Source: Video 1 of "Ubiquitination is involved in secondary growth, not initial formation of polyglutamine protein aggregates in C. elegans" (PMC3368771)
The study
The authors use C. elegans that express a tract of 82 glutamines fused to GFP (Q82::GFP, aggregation prone) in the body wall muscle cells, under the unc-54 promoter. They film young larvae by time-lapse fluorescence microscopy and test what ubiquitination enzymes do to the behaviour of this protein.

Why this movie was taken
It is part of the basic description of Q82::GFP in young larvae (the text says L1 and L2 stage). The caption names no mutation or RNAi treatment. Single panel: green is pseudocoloured Q82::GFP, with brightness and contrast raised so that diffuse, soluble material can be seen. Grey is one DIC image repeated in every frame as an anatomical reference, so it carries no information about movement or change. Wide-field epifluorescence, 10X lens with 2X optivar (200X total). One frame per minute, 60 frames, one hour of real time; plays at 10 frames/s. Scale bar 25 µm. No clock is printed.

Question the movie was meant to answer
Does the distribution of Q82::GFP fluorescence in the larva change over one hour, and if so where, how and how fast?

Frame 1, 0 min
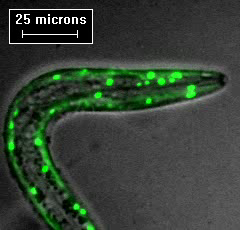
The body wall muscles of this young larva make Q82::GFP, a glutamine tract long enough to self-associate. These mononucleate, spindle-shaped cells lie end to end in four longitudinal strips under the hypodermis and bend the body. The unc-54 promoter, which drives a muscle myosin heavy chain, keeps supplying new protein. In other polyglutamine work, soluble molecules join assemblies that grow into compact inclusions, while chaperones and the ubiquitin-proteasome system act against misfolded protein. The level of each pool in a cell therefore reflects synthesis, assembly, disassembly and degradation. The movie asks whether the balance shifts within an hour.

At the start both states coexist. Q82::GFP fills the muscle strips along both flanks as a diffuse, probably soluble pool, strongest along the inner side of the bend, while compact foci, probably inclusions, sit within the strips. The foci are most crowded and largest toward the tapered end, probably the head, where some touch. The axial pharynx and intestine carry little signal, as expected for this promoter. Diffuse signal varies along the strips, so neighbouring cells may differ in how much soluble protein remains. The raised contrast saturates foci, so their apparent size of a few micrometres is an upper estimate, and one frame cannot show whether they are growing.

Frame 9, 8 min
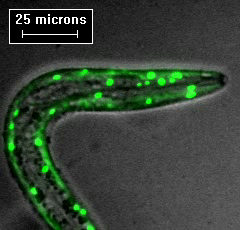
Over these eight minutes most muscle cells hold Q82::GFP in the same two states, but a few existing foci still gain material. All foci present at the start persist in place, no separate new one is clear, and the touching pair near the probable head end stays distinct. In the outer-flank strip just headward of the bend, one focus brightens by about 30% and widens, levelling off toward 8 min, while the compact foci beside it hardly change. A small focus at the inner bend brightens by about 20%. Signal overall rises only about 3%, so these gains are local and fit recruitment onto young assemblies, though a slight focal shift could add to them.

Foci that stay put fit compact assemblies too large to diffuse freely through the sarcoplasm; in C. elegans muscle, photobleached Q40 foci show essentially no recovery while soluble Q40 recovers rapidly (PMC7038566). Elsewhere the diffuse pattern is kept, so synthesis and loss are balanced or slow on this scale. Soluble protein can persist beside inclusions for minutes, perhaps because chaperones or slow nucleation restrain assembly, or because some of it is already in small oligomers unresolved here.

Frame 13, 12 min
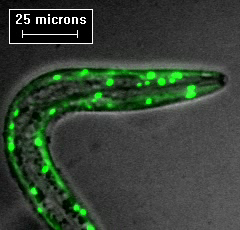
Soluble Q82::GFP has begun to condense into new foci in a few muscle cells, while their neighbours stay diffuse. In the strip opposite the outer flank, between bend and probable head, a spot beside an existing focus separates at about 9-10 min, and a second punctum nearby brightens steeply at 11-12. In the outer-flank strip past the bend, a faint spot at about 10 min roughly doubles in brightness by 12. A third site, beside an older outer-bend focus, is clear only at 12 min, so it is tentative.

Older foci hold their places and stay sharp, which argues against a focal shift. Gathering this fast fits slow nucleation followed by rapid recruitment of soluble protein or unresolved oligomers; synthesis alone would probably be too slow and would not draw signal together. Sites in separate strips start within about two minutes of each other, so chance coincidence and a shared trigger are both possible. The inner-bend strip stays mainly diffuse, but where it meets the focus farther from the head its signal is now about a quarter above the adjoining strip, a possible early site.

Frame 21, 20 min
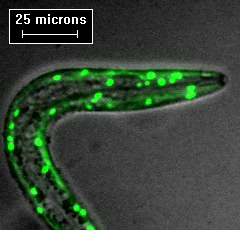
The foci that appeared around 10-12 min grow as nearby soluble Q82::GFP is lost, most strikingly in the strip past the outer bend. There the diffuse band on the tail-ward side of the new focus falls by nearly half, over roughly 8 µm, while the stretch between it and the next older focus barely changes. This one-sided depletion suggests that the focus draws mainly on one cell and sits near its border. The tentative spot beside the older outer-bend focus is confirmed by about 16 min, and the strip beyond that older focus also dims by about 40%. In the opposite strip both puncta brighten while the diffuse patch bend-ward of them fades.

Loss next to gain supports recruitment over new synthesis, although degradation could remove some diffuse protein, and saturation hides later growth. The focus past the outer bend brightens little after about 15 min while its band keeps dimming, so it probably still takes up protein unseen. The touching foci remain distinct. In the inner-bend strip a small bright point now marks the contact with the focus farther from the head, probably a new site, although the strip around it stays strongly diffuse.

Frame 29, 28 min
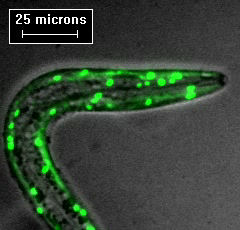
A muscle cell in the outer-flank strip, between the bend and the probable head end, is probably starting to condense its soluble Q82::GFP. The diffuse band there becomes uneven from about 24 min, and by 28 min a small punctum stands out beside an older faint patch, which has not yet dimmed. Only persistence will show that it is a nucleated focus. A start more than ten minutes after the first sites fits rare nucleation better than a single signal shared across the muscle.

The bright point in the inner-bend strip persists beside the focus farther from the head without separating clearly. The diffuse signal headward of it rises by roughly a tenth, so there is no sign of depletion; local supply or a small shift of the strip in focus could explain this.

The foci from 10-12 min now change little, and the band past the outer bend levels off at less than half its starting signal, consistent with a depleted nearby supply. At the outer bend, however, the gap between the two touching foci begins to fill, which growth at their contact could cause. No focus visibly dissolves, so any disassembly or degradation is slow on this timescale.

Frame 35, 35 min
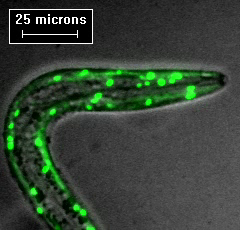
The outer-flank muscle cell between the bend and the probable head end has now formed a focus, confirming the tentative call at 28 min. Its punctum persists in one place and becomes brighter and more compact by about 33-35 min, while the faint patch beside it, on the side toward the bend, begins to dim. Loss next to gain again fits recruitment of soluble Q82::GFP or small oligomers. The patch may have been a looser assembly that lost material to the focus, but wide-field images cannot show that transfer directly. This focus rises more slowly than those that began near 10-12 min, so nucleation or supply may differ between cells.

Elsewhere the muscle is quiet. Older foci neither move far nor visibly shrink, and no other site clearly starts to condense. In the inner-bend strip the small bright point stays beside the focus farther from the head, and the diffuse signal around it does not fall. A high soluble level there has thus not led to the rapid depletion seen in weaker strips.

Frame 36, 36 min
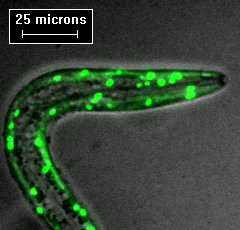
The muscle cells did not visibly change how they partition Q82::GFP in this one minute. The diffuse signal of every strip brightens together by about 6-10%, which is better explained by illumination or exposure than by synthesis in all cells at once. Against that shared rise, the newest focus, in the outer-flank cell between the bend and the probable head end, gains nothing clear, so any growth is too slow to show in a minute. The looser, blurred spot beside the touching foci in the opposite strip has not compacted further, and the inner-bend strip keeps its strong diffuse pool.

The foci hold their places, so the muscle is still. Because overall brightness can jump like this, a small brightening alone says little about assembly. The earlier cases in which a focus gained while its neighbouring strip faded remain good evidence of real redistribution, since a shared flicker cannot move the two in opposite directions.

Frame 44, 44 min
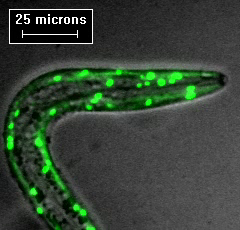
The outer-flank muscle cell between the bend and the probable head end is still losing soluble Q82::GFP beside its young focus. The focus gains little visible brightness after about 38 min, partly because it is near saturation, but the patch on its bend-ward side falls by about a quarter and merges into the thin diffuse band. Continued loss beside a persistent focus favours recruitment, although degradation could also remove some of the diffuse pool.

In the inner-bend strip, the small bright point beside the focus farther from the head sharpens by about 40 min and is still there at 44 min, making it a more convincing new focus. About 8 µm farther from the head in the same strip, a second faint point stands out from its surroundings, a candidate site that needs to persist. Most of the strip keeps a strong diffuse signal, so any depletion is at an early stage.

At the outer bend and in the opposite strip, the gaps between touching foci have become hard to resolve, yet the pairs stay elongated. They have not rounded up as fusing droplets would. The mature foci elsewhere hold their places.

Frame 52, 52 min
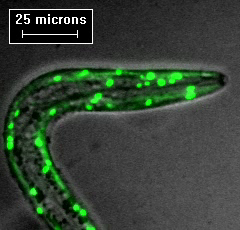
The inner-bend muscle is now probably losing soluble Q82::GFP to its new foci. The point touching the older focus becomes rounder and more distinct, while the diffuse strip on both sides of it dims by about 15%, roughly 10% more than the general fall in brightness. This loss next to a persistent spot supports a nucleated focus. The faint point about 8 µm farther from the head also persists and stands out more, at about 1.4 times its immediate surroundings, so it is probably a second new site in this strip. Most of the strip still keeps its diffuse signal. Conversion here looks slower than at the sites that switched at 10-12 min, perhaps because this larger pool takes longer to deplete.

The young focus in the outer-flank cell between bend and probable head end no longer grows visibly, and the patch beside it keeps fading until about 51 min, so its nearby supply is probably running low. Elsewhere the foci stay put, and the touching pairs remain elongated, as expected for solid-like assemblies. The looser spot in the opposite strip still has not compacted.

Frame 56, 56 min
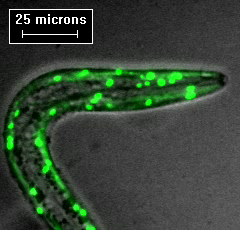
The muscle cells are nearly quiet again, but one may be starting a late switch. In the outer-flank strip, just bend-ward of the large foci near the probable head end, a thin stretch of diffuse Q82::GFP gathers into a tiny punctum that stands out at 55 and 56 min. All strips brighten together by about 9-10% from 54 to 56 min, but this spot gains roughly a quarter over the same minutes, so part of the change is local. It is barely above the surrounding signal and is only a candidate nucleus. If it persists, it would show that new sites can arise even late in the hour.

The two touching foci at the outer bend show no further closing of the gap beyond the shared brightening; their boundary is hard to resolve but the pair stays elongated and does not round up as fusing droplets would.

The newer inner-bend foci hold their size beside a still strong diffuse pool, so depletion there is slow or paused. Mature foci elsewhere neither move nor visibly dissolve.

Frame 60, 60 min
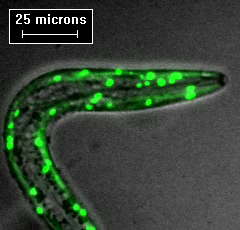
The larva ends the hour with Q82::GFP still shifting at a few muscle sites. The late punctum in the outer-flank strip persists through these minutes and stands out better at 60 min, about 1.3 times the adjoining strip, so it is probably a true nucleus, though far smaller than the older foci. In the opposite strip, the loose spot beside the touching foci looks a little brighter and tighter by 59-60 min. It may be compacting at last, but the change is small. In the outer-flank strip far past the bend, where the body leaves the field, diffuse signal falls by more than a third from about 56 min; a focus outside the field could be drawing on it, but none is seen.

The other foci hold their places, and the inner-bend strip keeps much of its diffuse pool beside its two newer foci. Across the hour, then, the movie shows soluble Q82::GFP gathering into immobile foci at scattered sites, several close together near 10-12 min and others later. The quickest rise takes about 5 min and slower ones more than 15, with nearby diffuse signal fading in several cases. No focus visibly dissolves. This fits local nucleation followed by recruitment, while other cells keep soluble protein beside existing foci.

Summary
The body wall muscle cells of this larva hold Q82::GFP as a diffuse, probably soluble pool and as compact, immobile foci, probably inclusions. Over the hour, several sites converted diffuse protein into foci. In the first 8 min a focus in the outer-flank strip headward of the bend was still brightening, but no separate new focus was clear. From about 9-12 min foci formed past the outer bend, at the outer bend and in the opposite strip, rising to near full brightness in about 5-12 min. A site between the bend and the probable head end rose between about 21 and 38 min, while the patch beside it faded until about 51 min. In the inner-bend strip one point emerged gradually from about 12-16 min and became distinct by 40-52 min; a second, about 8 µm farther from the head, became visible by about 44 min. A tiny punctum appeared near the head-end foci at 55-60 min. Nearby diffuse signal faded in several cases, which fits recruitment of soluble protein or small oligomers. No focus visibly dissolved. The events fit local nucleation followed by growth that slows as local protein runs low. Cell borders are not visible, so one-cell-one-event remains a guess.

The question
Yes, the distribution changes locally. Diffuse Q82::GFP gathers into about seven new foci, plus one late candidate, in both visible flanks, while most older foci stay put. The quickest site rises in about 5 min, others in 8-17 min, and the first inner-bend site over most of the hour. Comparing 0 with 24 min shows the first set, including loss of more than half of the diffuse signal on one side of the focus past the outer bend. The 35, 52 and 60 min frames add the later sites. The movie answers whether, where and how fast clearly, but how only partly. Saturated foci, wide-field blur and shared brightness jumps of up to 10% prevent a protein balance, and synthesis, degradation and transfer cannot be separated. The second movie of the study, from another field, shows the same pattern: a focus brightens over about 6-7 min while the band beside it loses roughly two thirds of its signal.

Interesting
1. Four foci at three places pass half their rise within about two minutes, at 10-12 min, and later sites are spread out. Nucleation may be independent and this a coincidence, or something shared, such as mounting or illumination, may have helped. Confidence is low with so few events. Filming many larvae, some kept dark before imaging, would test this.

2. Past the outer bend, depletion is one-sided: the strip tail-ward of the new focus loses more than half its signal while the stretch toward the next focus changes little at first. The focus may sit near a cell border and draw on one cell only. Confidence is moderate about the asymmetry and low about the border. A muscle membrane marker would show it. Several new foci also arise touching older ones, which could reflect seeding or two cells meeting.

3. The inner-bend strip keeps a strong diffuse pool throughout and converts slowly, although weaker strips condense quickly. Concentration alone may not set the pace; chaperones or oligomer state could matter. Confidence is moderate that the pool persists and low about the cause, since tissue thickness affects brightness. Calibrated confocal imaging and chaperone knockdown would help.

4. The touching pairs at the outer bend and in the opposite strip lose their gaps mainly between 20 and 44 min without rounding up. Growth at the contact or slow, solid-like joining could explain this. Confidence is low because of saturation. Unsaturated, high-resolution imaging, with photobleaching of one focus, would show whether they exchange protein.

